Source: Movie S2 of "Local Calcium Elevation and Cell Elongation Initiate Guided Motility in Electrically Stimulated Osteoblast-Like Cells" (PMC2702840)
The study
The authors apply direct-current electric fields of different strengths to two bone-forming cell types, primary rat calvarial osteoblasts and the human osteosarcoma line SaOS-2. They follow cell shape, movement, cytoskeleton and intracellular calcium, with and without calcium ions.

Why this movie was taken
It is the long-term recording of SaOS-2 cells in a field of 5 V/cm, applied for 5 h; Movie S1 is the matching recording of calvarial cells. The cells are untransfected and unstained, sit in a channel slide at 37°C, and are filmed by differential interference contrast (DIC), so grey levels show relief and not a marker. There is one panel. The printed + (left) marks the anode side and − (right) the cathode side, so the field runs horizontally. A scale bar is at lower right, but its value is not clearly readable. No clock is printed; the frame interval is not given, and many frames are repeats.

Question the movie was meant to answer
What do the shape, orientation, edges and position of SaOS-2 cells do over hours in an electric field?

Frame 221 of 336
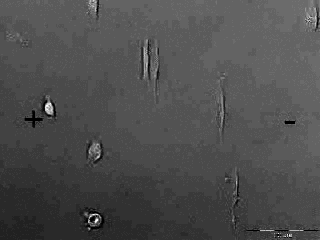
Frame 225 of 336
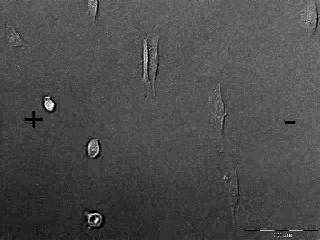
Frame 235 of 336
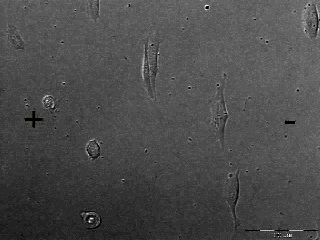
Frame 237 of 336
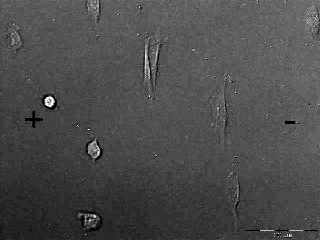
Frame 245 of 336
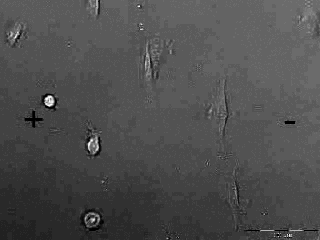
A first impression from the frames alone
The recovered cell re-forms its cross-field axis on largely new ground. Seen: while contracted, the cell moves along its old axis toward its former upper pole. The respread lens at 276-333 reaches well beyond the upper tip of the spindle at 171 and has left much of the old lower footprint. Anodal displacement nearly pauses from about 221 to 257 while this axial move happens. The first respread shape at 257-266 is a little tilted and straightens later. Inference: adhesions under the old spindle cannot hold the whole orientation memory, which favours the field, or an internal polarity, imposing the axis again. A tether at the upper pole could still have guided the path.

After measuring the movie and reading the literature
Contracted cell re-elongates across field on new ground
One bone-tumour cell in an electric field (of three in the movie that contracted strongly) shrinks to a nearly round shape, shifts along its old long axis, and stretches out again across the field almost entirely off the ground it had just occupied, but the movie cannot say whether the field or the cell's own leftover polarity set the new direction.

The decisive test, respreading with the field off or rotated, is missing, so what sets the new axis is untested. The evidence is one cell: of three in this 5 V/cm SaOS-2 movie that contracted strongly, one respread and two stayed round.

That lower-middle cell first becomes a narrow spindle lying across the field, then shortens to a small bright oval, and later spreads again as an upright lens. The reader said the lens stands on largely new ground. That is correct. Almost none of the late lens (0.00-0.01; at most 0.10 after shifting the old outline by 3 pixels) lies on the spindle's footprint from frames 163-181, and 0.05-0.14 lies on ground sampled from 60 to 220. A stationary neighbour moved no more than about 3 pixels from 225 to 333, bar one focus-shifted frame, while the lens centre rose 15. The anodal pause around 225-266 is real, but the later anodal move is only about 3 pixels beyond that neighbour's. The early tilt is unreliable in single frames.

The biological inference is weaker. First, the cell was never truly round: at its most compact it kept an aspect ratio of 1.31, tilted about 11 degrees from upright. Second, new ground was reached in steps, each shape partly overlapping the last (0.34, 0.43, 0.74, 0.64), so contacts could be handed on; against this, only 0.24 of the final lens lies on the contracted outline, and tilt changes sign. Third, only 9% of the same spindle at 163-181 lay on its own frame 60-67 footprint. Turnover of ground happened without rounding, so it does not separate field from memory. What remains is narrow: a fixed adhesion pattern under the old spindle is unlikely to have templated the final lens.

Contraction drew the lower end up, while the upper edge drew back about 5 pixels and returned; the left-hand spindle also moved upward. This suits an upper-pole anchor, though no fibre is resolved. Recovery begins shortly after frame 235, where focus changes and specks appear. A disturbance is possible, although automatic tests did not single that frame out.

Neither of two other movies repeats it: S1's rounding is a division, and S6 shows none. The paper reports cross-field elongation and early contraction, not this recovery. The nearest opened paper treats respreading into or out of an old footprint as a test of adhesion memory in mitosis. I rate this a sound one-cell observation of a known kind, with its mechanism open.

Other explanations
1. The field alone re-imposes the axis on a cell with no memory (about 20%). FOR: new ground; sign change of tilt; cross-field alignment is what the field does here. AGAINST: the cell never became fully round. UNTESTED: field-off or rotated-field respread.
2. A tether or retraction fibre at the upper pole guides path and axis (about 15%). FOR: the upper edge moves little during contraction and a tip points upward at 223 and 237; the left spindle also contracts and goes up, y 116.5 at 171 to 100.2 at 233, so 2 of 2 measured spindles moved along their axis to the upper pole. AGAINST: no fibre is resolved; the upper edge first drew back about 5 px (139 at 200, 144 at 216) and then returned; marks above the cell at 242-257 may be compression noise; the final lens reaches well past the old tip.
3. Artefact: drift, focus or segmentation (<5%). Drift is too small and three thresholds agree, though single-frame outlines can fail, as at 314.
Confounder for the trigger of recovery: at frame 235 focus changes and round specks appear, and re-elongation follows (major axis 20 px at 245, 25.7 at 257). A disturbance of medium or a field interruption cannot be excluded. My automatic tests came out against singling this frame out: the jump was not an outlier and the second speck count did not rise; a cruder count did rise somewhat.

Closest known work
Nearest opened: PMC7614879 (passages). Daughter cells normally respread along retraction fibres into the mother's footprint; with oncogenic Ras they tend to escape it, and it cites the same in HeLa. Same: respreading relative to an old footprint as a test of adhesion memory. Differs: mitosis, no field. Left as new: one non-dividing cell doing this in a steady field.
PMC2702840 (source, opened): cross-field elongation and anodal migration, not recovery after contraction.
PMC10165398 (opened at passages): interphase HeLa cells rounding on de-adhesion leave retraction fibres whose adhesions slip. Differs: enzyme-induced, no field.
PMC8257581 (opened at passages): cells leave long-lived footprints that attract them back. Differs: no rounding, no field.
PMC3042415 (opened, word search only): SaOS-2 electrotaxis by the same group; my search words found nothing on rounding.
PMC10452584, PMC9582662 (abstract openings only): field responses of fibroblasts and osteoblasts; no rounding or respreading mentioned there.

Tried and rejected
Stage drift as the cause: rejected. Threshold dependence: rejected, three settings agree. The idea that leaving the footprint by itself argues against adhesion memory: rejected, because only 9% of the 163-181 spindle lay on its own frame 60-67 footprint (one threshold). Division as the reason for contraction: one cell goes in and one comes out, unlike the clear division in Movie S1. Template tracking of the printed plus was unusable. Segmentation of the faint right-hand cell failed and was not used. Automatic jump and speck tests did not isolate frame 235. The first footprint run returned no output and was replaced by a check. Not run: footprint before frame 60, and the 60-67 control at other thresholds.

